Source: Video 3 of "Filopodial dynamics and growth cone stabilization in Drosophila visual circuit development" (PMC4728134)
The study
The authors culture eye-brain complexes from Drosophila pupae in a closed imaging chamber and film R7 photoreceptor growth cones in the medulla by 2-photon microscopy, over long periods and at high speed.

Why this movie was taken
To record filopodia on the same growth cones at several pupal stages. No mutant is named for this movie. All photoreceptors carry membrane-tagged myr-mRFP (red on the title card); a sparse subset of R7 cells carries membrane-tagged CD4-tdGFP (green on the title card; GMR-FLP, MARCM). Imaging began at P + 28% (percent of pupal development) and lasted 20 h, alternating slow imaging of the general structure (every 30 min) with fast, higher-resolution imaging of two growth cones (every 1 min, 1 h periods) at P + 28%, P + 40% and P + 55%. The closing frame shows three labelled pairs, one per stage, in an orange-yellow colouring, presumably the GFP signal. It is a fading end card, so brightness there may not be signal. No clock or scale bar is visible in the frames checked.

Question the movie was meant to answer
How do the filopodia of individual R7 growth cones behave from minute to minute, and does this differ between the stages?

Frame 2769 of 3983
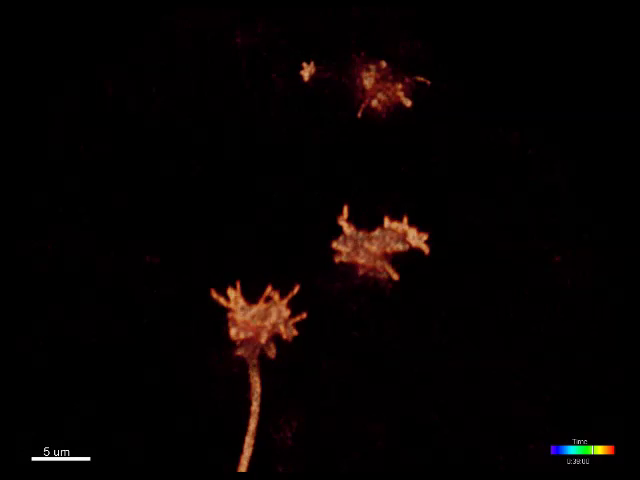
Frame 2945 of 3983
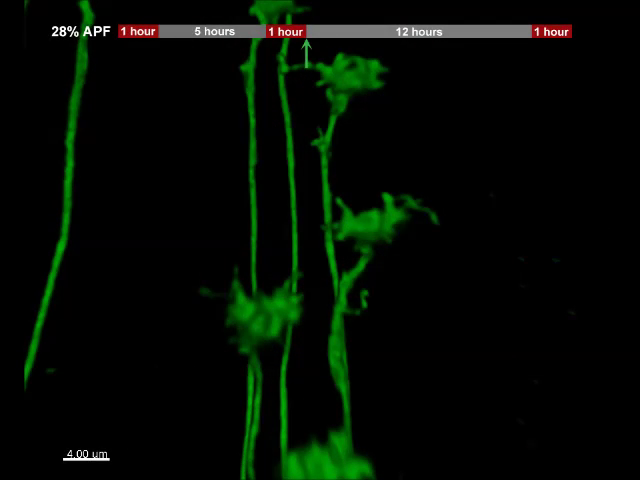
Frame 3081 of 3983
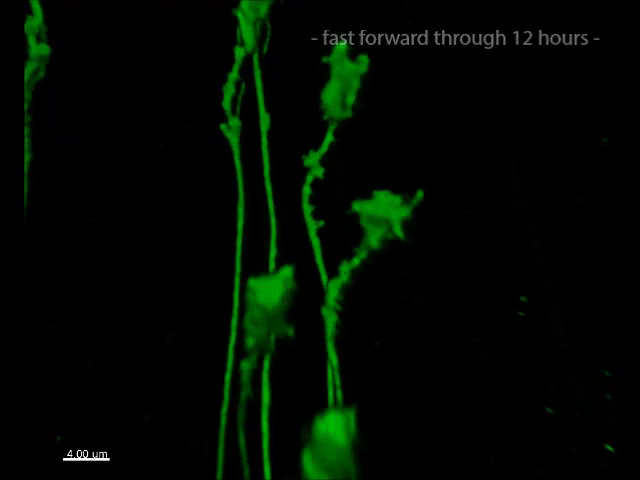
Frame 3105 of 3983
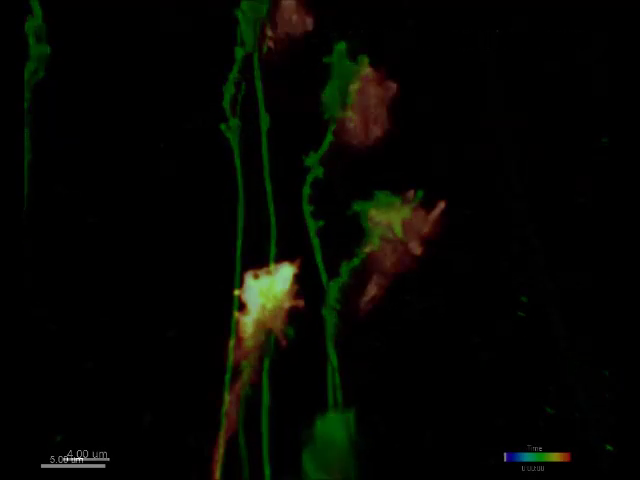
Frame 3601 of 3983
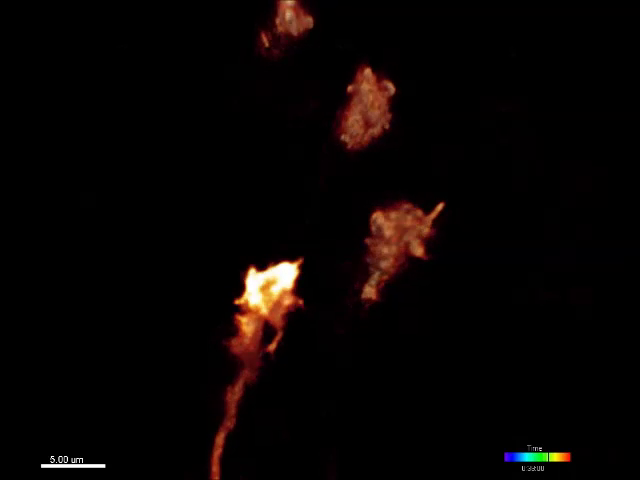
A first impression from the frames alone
Spurs cluster along one stretch of shaft, appear mainly on one side, and spare much of the neighbouring axons. During the 12-hour interval the far cone's shaft changes from a thin line with one knob (2942) to a row of several short spurs (3081). The spurs look comb-like along the outside of its curve. The middle cone's neck becomes beaded. Nearby labelled axons stay mostly smooth, apart from a forked knob on one of them (3055, 3081). The notes record the roughening, but not its serial, one-sided and locally restricted pattern. Possible causes (inference) are a local partner along that side, nascent contacts, the shaft swelling that lengthens R7 terminals, or axonal stress in culture. Smooth neighbours argue against a general loss of axon health.

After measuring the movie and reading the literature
R7 axon shafts roughen behind their own tips
As fly R7 axons mature in a cultured brain, short spurs and knobs appear on the shaft just behind the axon's own tip; a neighbouring axon does the same, the spurs do not stay on one side, and the source paper already shows this change.

What could not be tested comes first: this clip shows no neuropil marker, no actin or synaptic marker and no uncultured match, and only projections. The cause and function of the spurs are therefore untested here.

What is seen is that R7 shafts roughen between about P+40% and P+55%. Of four stretches measured, three carry more bumps at the end than at the start and one, axon B, stays smooth. The far shaft goes from 2 bumps to 3-6 in later frames, but at a low threshold the rise almost vanishes. Axon A is clearer, from 1 to 8 and then 5, at all three thresholds. The middle neck is convincing only at the last time point. The clip is a held still before 3004 and from 3081 to 3095, so the 'comb' is one time point.

The two features that made the finding interesting fail. Spurs on the far shaft do not keep to one side: 15 left and 13 right over eight frames, reversing from 4/2 at 3046 to 1/3 at 3081. The final teeth are on the inner side of the bend, facing the middle cone, not the outside as reported. Neighbours are not all spared: axon A looked smooth because most of what is visible lies far behind its own cone; in the 7 um next to that cone it roughens, and in the next 6 um it has 0-1 bump throughout. Axon B remains an exception; the cone it ends in is not clear.

In Video 5, both followed R7 shafts went from 0 bumps at 2 h to 4 each at 8.5 h of the second session. One of them leans right (3 left, 9 right), which counts mildly against my view on sides. Videos 2, 4 and 6 show knobbly shafts by eye only.

The best reading is ordinary maturation, about 80% likely. The paper already says it: Figure 3-figure supplement 1 shows spurs on the medulla shaft and none on the axon outside, the text describes a branched axon shaft, the Figure 3 legend a brush-like look around P+55%, and Figure 5-figure supplement 1 shaft knobs over 17.5 h. A caution is that filopodia counts on the growth cones of this experiment fall by P+55%, and ex vivo counts in Figure 3d stay low, so those plots do not support a strong brush stage in culture. Culture may add to it: late 20-HE cultures show excess filopodia. The nearest other opened paper, PMC7067798, maps filopodia and synapses along R7 at later stages.

The roughening is real, the sided and selective pattern is not supported, and the rest is in the source paper.

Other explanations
(1) Culture or hormone effect as the main cause, about 12%. For: 20-HE cultures from late stages show excess filopodia on R7 terminals; no uncultured match of this view. Against: in Fig. 2-S2 the visible excess is mainly at the tip, and the smooth stretch of axon A stays smooth. (2) Local partner drawing a side-restricted comb, about 3%. For: at 3081 spurs are 1 left, 3 right, facing the middle cone; one Video 5 shaft is 3 left, 9 right. Against: far shaft totals 15/13 and reverses between 3046 and 3081. (3) Rendering or deconvolution texture, about 5%. For: videos use deconvolved data and the far rise nearly vanishes at threshold 25. Against: loops and processes of clear length are visible in consecutive frames. (4) Nascent synaptic contacts: compatible with the main reading, not testable here.

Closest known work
Nearest: PMC4728134, the source (passages and eight figures opened): same cells, stage and restriction to the medulla shaft; what is left over is only a count of side and distance per shaft, which gave no lasting side. PMC7067798 (passages opened): filopodia, bulbous tips and synapses along R7 in M1-M6 at P+70% and adult; later stage, with markers, not this onset. PMC3873376 (passages opened): en passant presynaptic sites along R7/R8 shafts; synapses, not spurs. PMC7987344 (R8 radial filopodia) was seen as an abstract only, not opened.

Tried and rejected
Lasting one-sided comb: rejected for the far shaft (15 left, 13 right over 8 frames). Neighbours spared: rejected for axon A, still true of axon B. Thresholds 25, 40, 60: axon A rises at all three; the far shaft only at 40 and 60. Control for the counter: it finds the visible fork and teeth on A and little on smooth B. Stills mapped. An axon A path at 3081 that strayed in a check was re-traced in a check. Limits: single observer, hand-placed end points, changing zoom and tilt, no statistics, axons in one brain are not independent.

